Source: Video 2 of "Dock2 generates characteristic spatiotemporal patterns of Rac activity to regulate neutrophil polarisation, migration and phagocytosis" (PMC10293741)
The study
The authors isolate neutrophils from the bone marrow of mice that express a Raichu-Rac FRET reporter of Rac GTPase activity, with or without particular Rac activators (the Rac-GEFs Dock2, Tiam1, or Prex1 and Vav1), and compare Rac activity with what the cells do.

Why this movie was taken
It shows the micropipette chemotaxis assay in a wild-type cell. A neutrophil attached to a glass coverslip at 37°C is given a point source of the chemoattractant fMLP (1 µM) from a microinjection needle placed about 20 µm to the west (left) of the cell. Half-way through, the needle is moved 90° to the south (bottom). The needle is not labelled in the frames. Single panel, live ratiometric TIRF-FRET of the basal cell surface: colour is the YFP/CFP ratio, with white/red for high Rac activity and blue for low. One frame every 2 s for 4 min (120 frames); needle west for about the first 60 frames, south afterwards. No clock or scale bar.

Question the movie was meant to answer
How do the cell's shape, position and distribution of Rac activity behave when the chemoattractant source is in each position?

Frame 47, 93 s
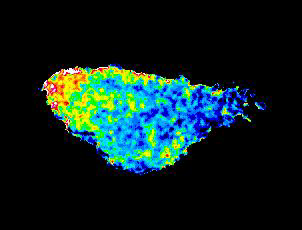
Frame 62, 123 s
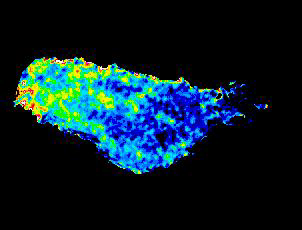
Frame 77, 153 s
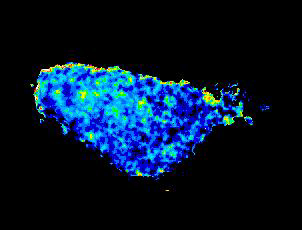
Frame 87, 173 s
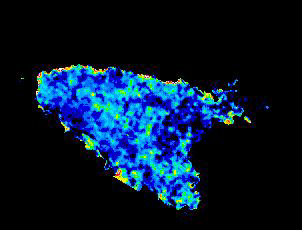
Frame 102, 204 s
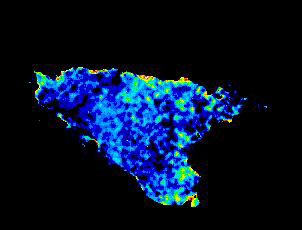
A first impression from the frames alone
A moderate-Rac zone seems to travel through the cell interior from the old front to the new lobe. Seen: as the old front fades, its interior activity does not simply vanish. The most active interior patches lie behind the old tip at 137 s, further back at 143-149 s, in mid-body at 157-163 s, and form a streak toward the shoulder at 171-173 s. The lobe brightens next (177-192 s). Inference: the neutrophil may hand its front over through a travelling zone of Rac activation, or of GEF availability, across the basal membrane, rather than switching one pole off and independently switching on another. In other work, waves of actin regulators travel on the ventral membrane of neutrophil-like cells, so this is plausible; a continuous relay between two chemotactic fronts is not described in the background. Alternative: the mid-body only looks brighter because the old front decays first.

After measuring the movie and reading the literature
Rac activity sweeps inward as neutrophil turns
In one neutrophil, after the attractant source was moved, the zone of highest interior Rac signal passed from the fading old front to mid-body and then to the base of the new lobe, but the lobe had already begun to grow and light up before the zone reached it.

First, what went against the claim or could not be tested. This is one turn in one cell; neither other movie has a needle switch. No separate CFP and YFP channels or Rac-insensitive control exist here. The smooth shift of the active centre, which looks like travel, is also produced by a simulated crossfade between the patterns before and after the turn. Transient interior patches of similar size occur without a needle switch in 1 of 17 other windows by largest patch and 2 of 17 by total area. The zone has lower pixel noise than other deep regions of equal ratio even with rim and lobe excluded, 0.11 against 0.13, so a membrane-contact or brightness effect stays open.

What remains seen is more specific. As the old front fades, 14% of the interior rises above both its earlier and its later level, centred in mid-body. One site doubles, from 0.93 at 133 s to 1.89 at 163 s, while the cell mean is flat after 150 s; the paper's colour table gives the same result, far above patch noise. Peaks come in order: old front 133-141 s, mid-body 157-163 s, lobe base 171-173 s, lobe interior 179-184 s. No noisy crossfade of 2000 matched this order, though the sites lie on a route chosen from the data. Fine texture stays still, and the method recovers an imposed shift, so resolvable material does not flow with the zone.

The suggested handover is only partly supported. The lobe grows from 153-159 s and is 1.24 times the cell mean at 161 s, while its base is at 0.81 and peaks at 171 s (images). The lobe therefore did not wait for the zone. A second step of outgrowth coincides with the zone's arrival at 171-173 s, once.

My reading, untested as to cause, is inward collapse of the old Rac domain with an independent start at the new site. The nearest paper I opened is the source itself. It reports peak Rac moving to the centre in stationary cells and fast waves along the axis, describes the turn as a fall at one edge and a rise at another, and plots only the periphery. A still in its Fig. 5B shows the mid-body zone without comment. Inward Rac waves and actin waves that end in the cell core are known in other cells. New is only the ordered passage during an imposed turn, in one cell. The figure's clock runs some 20-30 s later than the movie, so times relative to needle movement are uncertain. Raw-channel kymographs from several turning cells would settle it.

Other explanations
1. Fading only, or crossfade between two fixed patterns. It explains the centroid shift but not the rise above both ends, up to 0.63 at the chosen sites against a null 99th percentile of 0.23. 0.07 as the full account.
2. Ordinary centre-high profile of a stalled cell plus independent lobe brightening. The paper shows peak Rac shifts to the centre in stationary cells (Fig. 6B; text). Fits the 157-163 s step; fits the later lobe-base peak less well. 0.3, overlapping the preferred account.
3. Spontaneous interior fluctuation unrelated to the turn. Patches of similar size in 1 of 17 other windows by largest patch, 2 of 17 by total area. 0.2.
4. TIRF contact, background or registration effect. Rim colours hint at channel offset (5 px of rim removed); the lower-noise signature of the zone persists after excluding rim and lobe (0.109-0.113 against 0.130-0.132), which counts for this rival. No separate channels. 0.2.
5. Bulk flow of cytoplasm: fine texture stationary; unresolved structures remain. 0.07.
6. The paper's ~6.5 s axial Rac waves (Fig. 7): too fast for a passage of about 30 s. 0.05.

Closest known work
Nearest opened: PMC10293741 (source): same cell and probe; reports peak Rac shifting to the centre on stalling and Rac waves along the axis. Left as new: one ordered, about 30 s inward passage during an imposed turn, reaching the base of a lobe already started.
PMC7380942 (opened, passages): propagating Rac/RhoA waves link front to rear; same: Rac activity travelling inward from the front; differs: mesenchymal-type migration, no source switch, no new front.
PMC6705860 (opened, passages): microglial dorsal actin waves start behind the leading edge, travel to the core and disappear, separate from turn-related edge ruffles; differs: actin, dorsal, unstimulated.
PMC10553818 (opened, passages): HL-60 reorientation with Rac/PIP3 biosensors, local Rac inhibition destabilises the front; peripheral kymographs; no interior relay in passages read.
PMC8595366 (opened, passages): multi-step HL-60 repolarisation; no travelling zone in passages read.
PMC5762918, PMC3199247 (search results only): cortical waves in immune cells; PIP3/actin state transitions.
Weiner's Hem-1 waves and ref. 41 could not be opened at the ids tried; leads from memory only.

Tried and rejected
Centroid shift as proof of travel: rejected, because a pulse-free crossfade makes it too (0.72 against 0.58). Fading-only: rejected by the rise above both ends. Peak-time plane fit: main movie 0.41-0.46 in the two windows starting at 121 and 141 s, 0.05-0.14 in its other seven, but up to 0.51 in Video 3, so not specific. Size of raw rise: 95th percentile 0.92 at 121-186 s against 0.81 at 175-240 s, not special. Lag correlation along the path: 0.59 forward against 0.53 at zero shift, weak. Hand-drawn path had a weak spot at s=114, mostly removed on the data-traced route; the dark gap at 159-163 s remained. My earlier hope that rim and lobe pixels explained the noise difference was tested and failed. Centroid displacement is larger here than in 25 other windows (0.58 against at most 0.41), but given the crossfade result it shows a switch of pattern, not travel. First texture-flow attempt stopped on a software error and was redone.

